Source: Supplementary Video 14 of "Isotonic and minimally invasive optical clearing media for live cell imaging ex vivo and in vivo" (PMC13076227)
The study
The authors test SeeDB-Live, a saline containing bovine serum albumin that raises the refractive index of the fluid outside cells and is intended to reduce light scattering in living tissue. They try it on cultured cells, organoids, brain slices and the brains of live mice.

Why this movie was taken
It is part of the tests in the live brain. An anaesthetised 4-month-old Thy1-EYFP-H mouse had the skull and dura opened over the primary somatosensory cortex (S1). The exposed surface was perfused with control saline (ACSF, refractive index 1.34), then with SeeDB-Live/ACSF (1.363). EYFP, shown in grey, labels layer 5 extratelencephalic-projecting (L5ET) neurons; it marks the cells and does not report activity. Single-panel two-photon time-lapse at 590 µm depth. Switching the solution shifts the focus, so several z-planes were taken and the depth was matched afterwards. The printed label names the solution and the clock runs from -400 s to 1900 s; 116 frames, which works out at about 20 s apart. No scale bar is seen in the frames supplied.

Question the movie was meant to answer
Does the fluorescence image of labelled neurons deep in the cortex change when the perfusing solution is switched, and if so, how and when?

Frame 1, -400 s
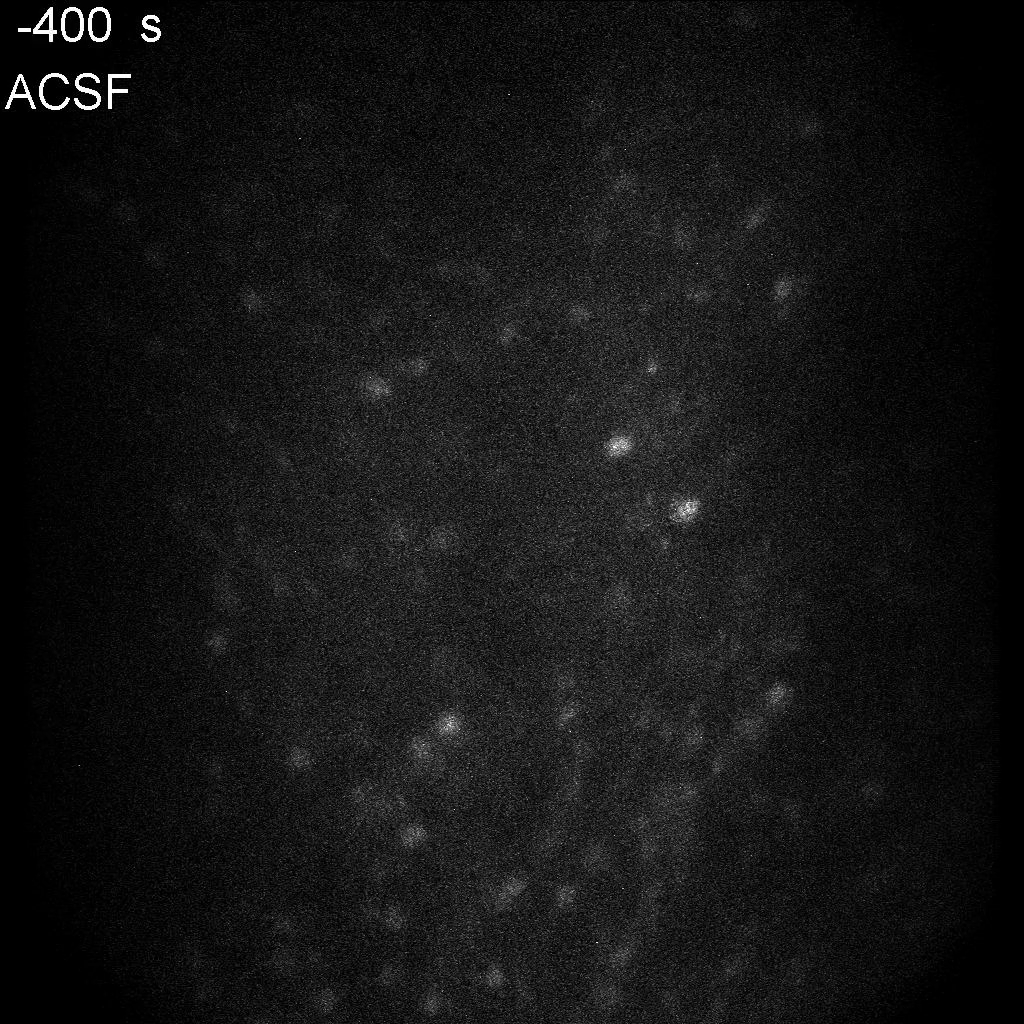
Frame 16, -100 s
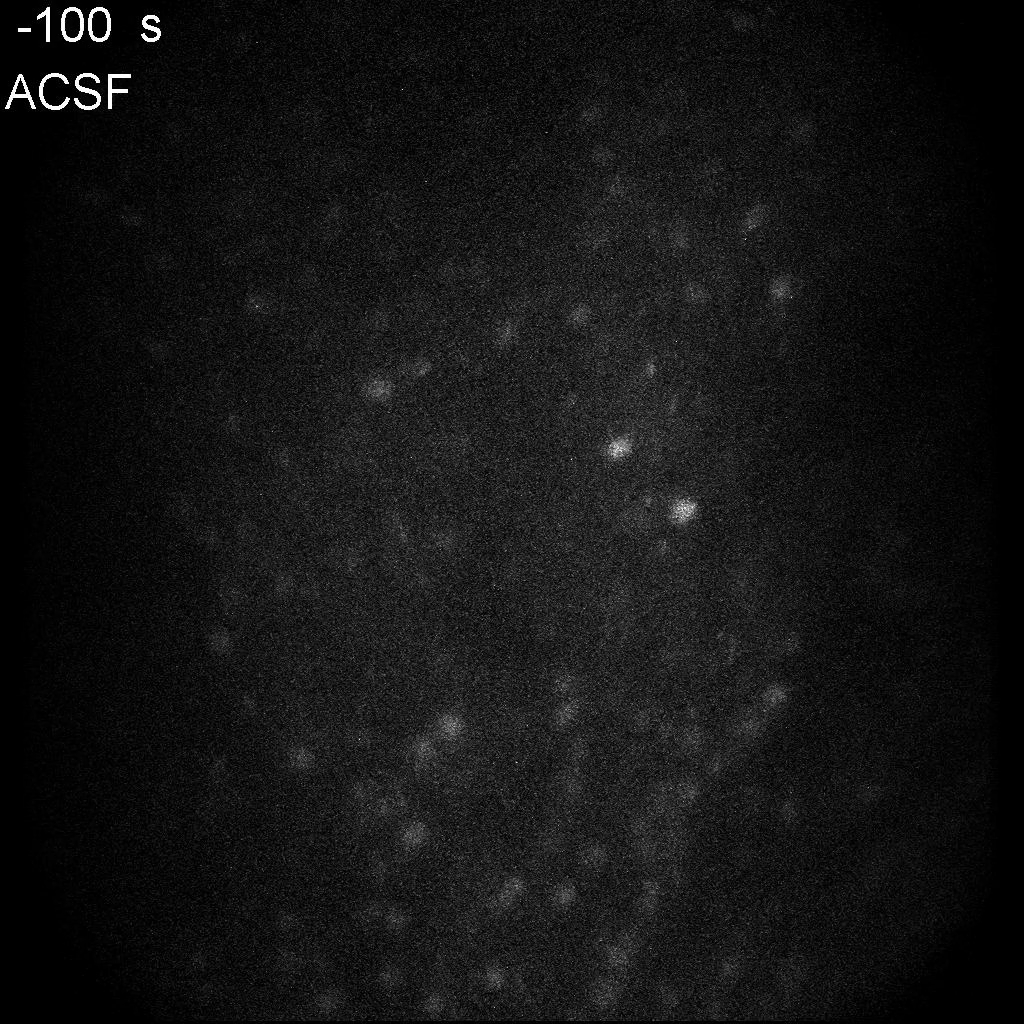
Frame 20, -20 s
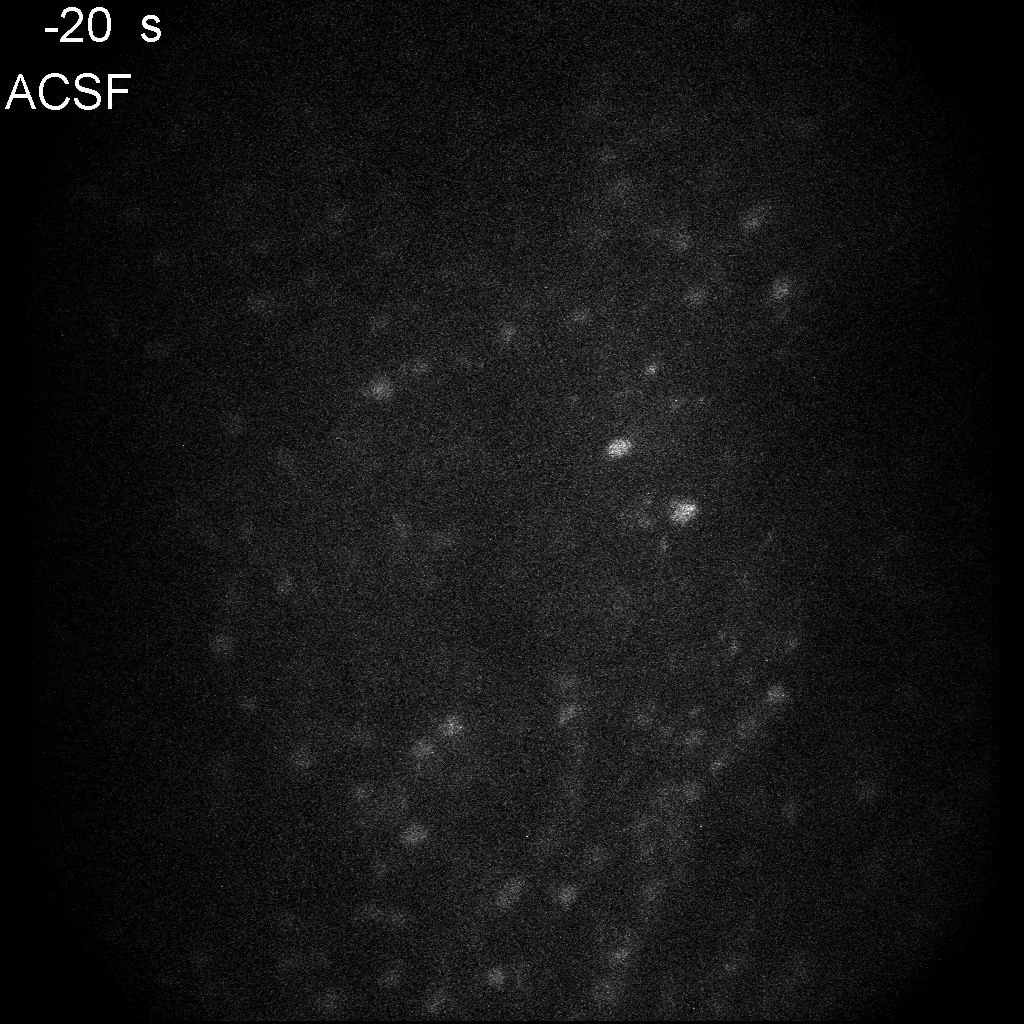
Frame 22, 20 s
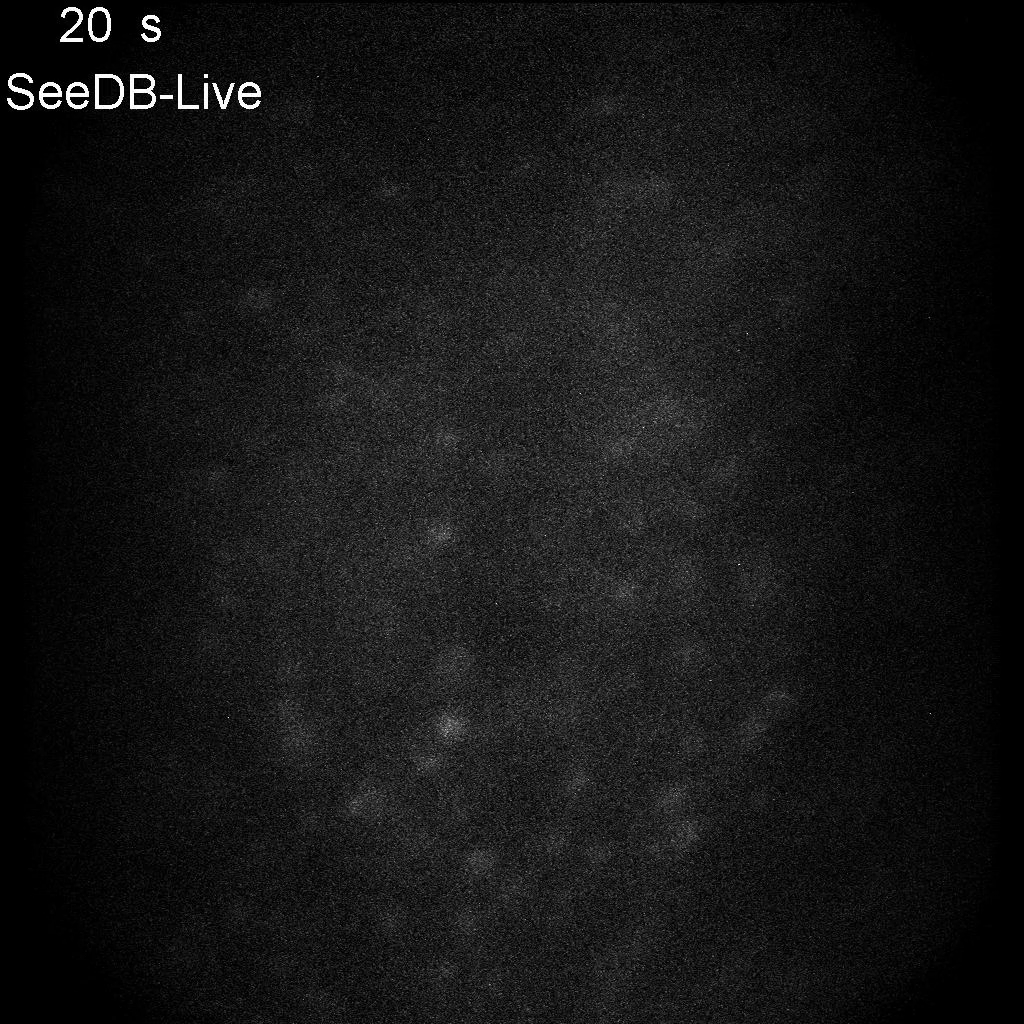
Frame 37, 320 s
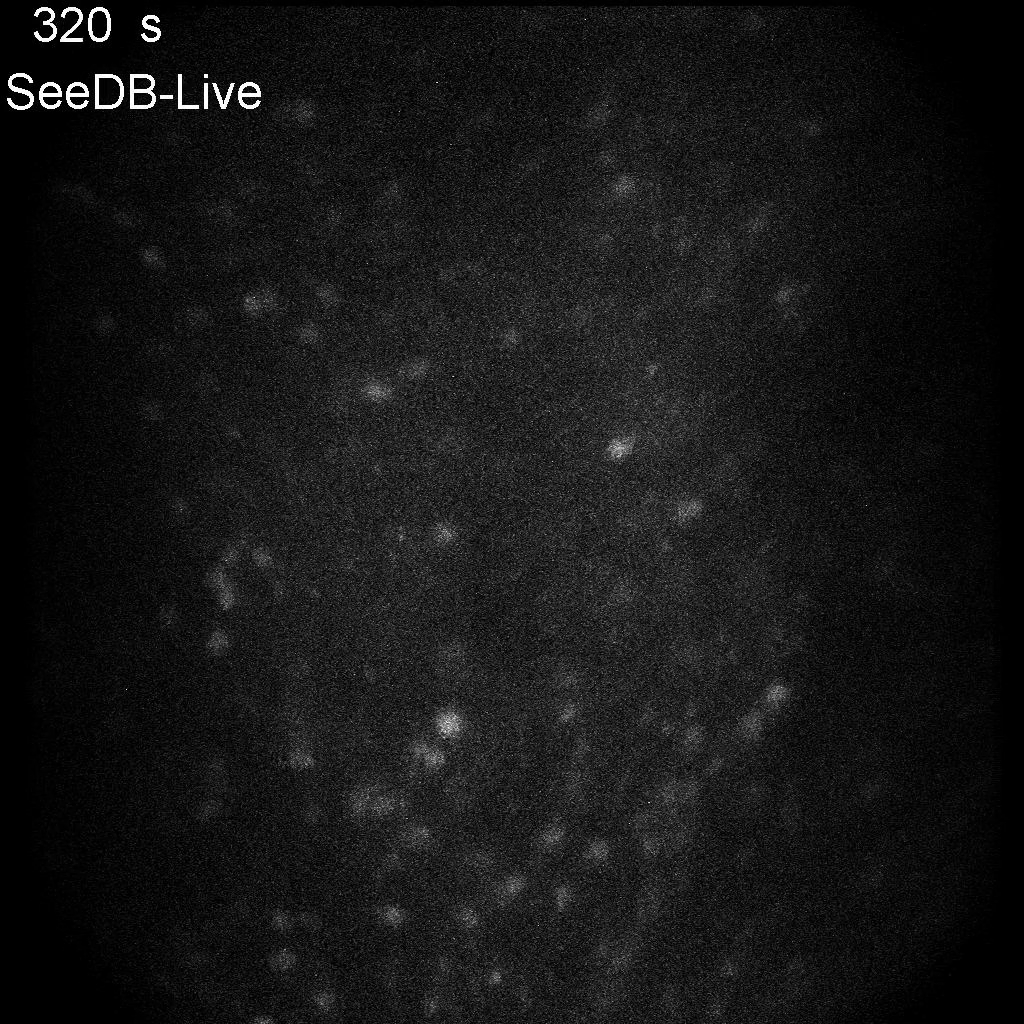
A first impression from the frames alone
The identities of the visible cells appear to order the frames along one depth axis: a jump one way at the switch, then a slow drift back through and beyond the control plane. Seen in frames: the faint soma above the upper soma and the lower-right member of the touching pair appear at 20-320 s and recur together at 980 s and roughly at 1620 s. Two soft somata to the lower right are clear at about 120-440 s, weak by about 700 s, and return at 980 s and faintly at 1620 s. Somata left of the upper soma and right of the left cluster do the reverse, absent or faint early and distinct after about 700-1040 s. By 1440-1560 s the upper soma is weak and a second body stands beside the lowest soma. Inference: 20-320 s, 980 s and 1620 s lean to one side of the control plane and 1440-1560 s to the other, so the control plane is probably crossed somewhere around 400-800 s. This goes beyond random refocusing: part of the later 'new' cells are a different layer of cells, and the fair comparison with ACSF is a restricted set of frames. Raising tissue index should shift focus only slightly if albumin fills a small extracellular fraction, so a multi-micrometre drift would need axial brain movement, swelling, stage drift or imperfect depth matching.

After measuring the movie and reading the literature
Imaging plane drifts deeper while the brain clears
In this one movie the imaged layer jumps about 8 micrometres shallower when the clearing saline arrives and later sinks by roughly 10 to 15 micrometres, so some cells that 'appear' late have simply come into focus, although the clearing itself still makes cells about 2.5 to 3.3 times brighter.

The movie is meant to show labelled deep neurons brightening as albumin saline clears the living cortex. The first reader suspected that changing cell identities also trace one depth axis. What could not be tested comes first: there are no raw z-planes, no view of the brain surface, and no second movie of this kind, so the cause of movement and its absolute size are inferred.

I followed 143 bright spots. With overall brightness removed, one shared component explains 73% of the change, against 34% for time-shuffled cells, and separate halves of the field agree, even frame to frame. The strongest test uses the late, reversible wobble, which progressive clearing cannot create. Above a 95% null, 106 of 143 cells follow the wobble of the others. The ordering it gives predicts the direction of change at the switch in 55 of 59 strongly loaded cells, and late in the movie in 70 of 72. Fourteen of 143 cells fade while 93 more than double.

One part of the reader's story is weak. Between 80 and 640 s only 38 of 60 cells agree, and the first minutes are flat; much of that change may be clearing. The time at which the control plane is re-crossed is also uncertain, 680 s or 1040-1380 s by axis.

Direction comes from anatomy. In Video 13's stack the compact apical trunk lies above its soma. All 21 rising cells start more compact than they end; fading cells show no trend (7 of 14). I infer that the plane was too shallow after the switch and later went deeper, by roughly 8 and then 10-15 um, within about 50%.

Drift was already present in ACSF, with the same sign, a similar rate and the same cells (58 of 65). SeeDB-Live is therefore not needed for the slow part. Brain relaxation after mannitol and dura removal, stage drift and imperfect plane choice remain untested.

Clearing survives. On the full axis, frames near control depth give median gains of 2.6 (660-930 s) and 3.3 (1300-1600 s, two frames). Focus widens the spread between cells: by 1700-1840 s the shallow third gains 2.1x and the deep third 6.1x, so late 'new' cells are partly a deeper set. The 10 and 30 min times shown in Fig. 4i, both labelled 590 um, probably straddle the control plane.

Nothing I read in the paper or reviews mentions residual drift. Z-motion changing two-photon intensity is well known (PMC7318612). This is a caution about one movie; the roughly 3-fold claim stands.

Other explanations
1. Clearing alone with cell-dependent speed (about 4% for the late changes; about 45% as the main driver during 80-640 s). For: brightness rises at near-constant d, the 80-640 s sign test is weak (38 of 60). Against, for the late part: reversals at 940-1000 and 1620 s, absolute fading in 14 of 143, ordering from reversible wobble predicts 70 of 72 late changes. 
2. Lateral motion/registration (under 2%): shifts about 1 px except just after the switch. 
3. Tilt of the plane as main cause (about 5%): position explains 6.5% of loadings; opposite halves agree. 
4. Noise or display scaling (under 2%): split halves r=0.99; whole-frame scaling is removed. 
5. Slow part caused by SeeDB-Live, e.g. osmotic swelling or tissue index (about 12%). Against: ACSF drift of the same sign and similar rate, 58 of 65 cells. For: frame wobble grows only later, median step about 0.03 in ACSF, 0.02 at 60-400 s, 0.09 after 680 s. 
6. Switching between stored z-planes (about 30% as a contributor). For: step at 660-680 s, sharp late jumps. Against: no quantised levels.

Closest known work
Nearest, opened in passages: PMC7318612. Same: axial motion changes two-photon ROI intensity with opposite sign in different ROIs; z is estimated per frame and corrected with each ROI's axial profile. Differs: awake fast motion, synapses, reference volume, no clearing or solution change; it says somata change little over a few um. What is left as new is only the application: slow residual depth change inside this clearing movie, also present before the switch. 
PMC7187339 (opened in passages): review, axial motion and drift as false positives. 
PMC5582871 (opened in passages): live index matching with iodixanol; no time-lapse focal drift in passages returned. 
PMC6707784 and PMC13104990: not opened, abstracts only.

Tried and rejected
80-640 s as a clear drift: flat at 80-340 s (wobble axis -0.02 [-0.08 to 0.04] per 400 s) and only 38 of 60 cells agree in sign. A single crossing time of the control plane: 680 s or 1040-1380 s depending on axis. Lateral flow of thin processes as direction cue: about 2 px per unit d, too small. Offset maps for a companion trunk: unclear. An earlier rise of compactness in fading cells (0.63 to 0.67, 9 frames) became 0.63 to 0.59 with 18 frames: no trend. Control/SeeDB depth matching in Video 13: erratic. Quantised planes: not seen. Whole-image correlation with ACSF peaks broadly at 320-900 s, with clearing and noise mixed in.

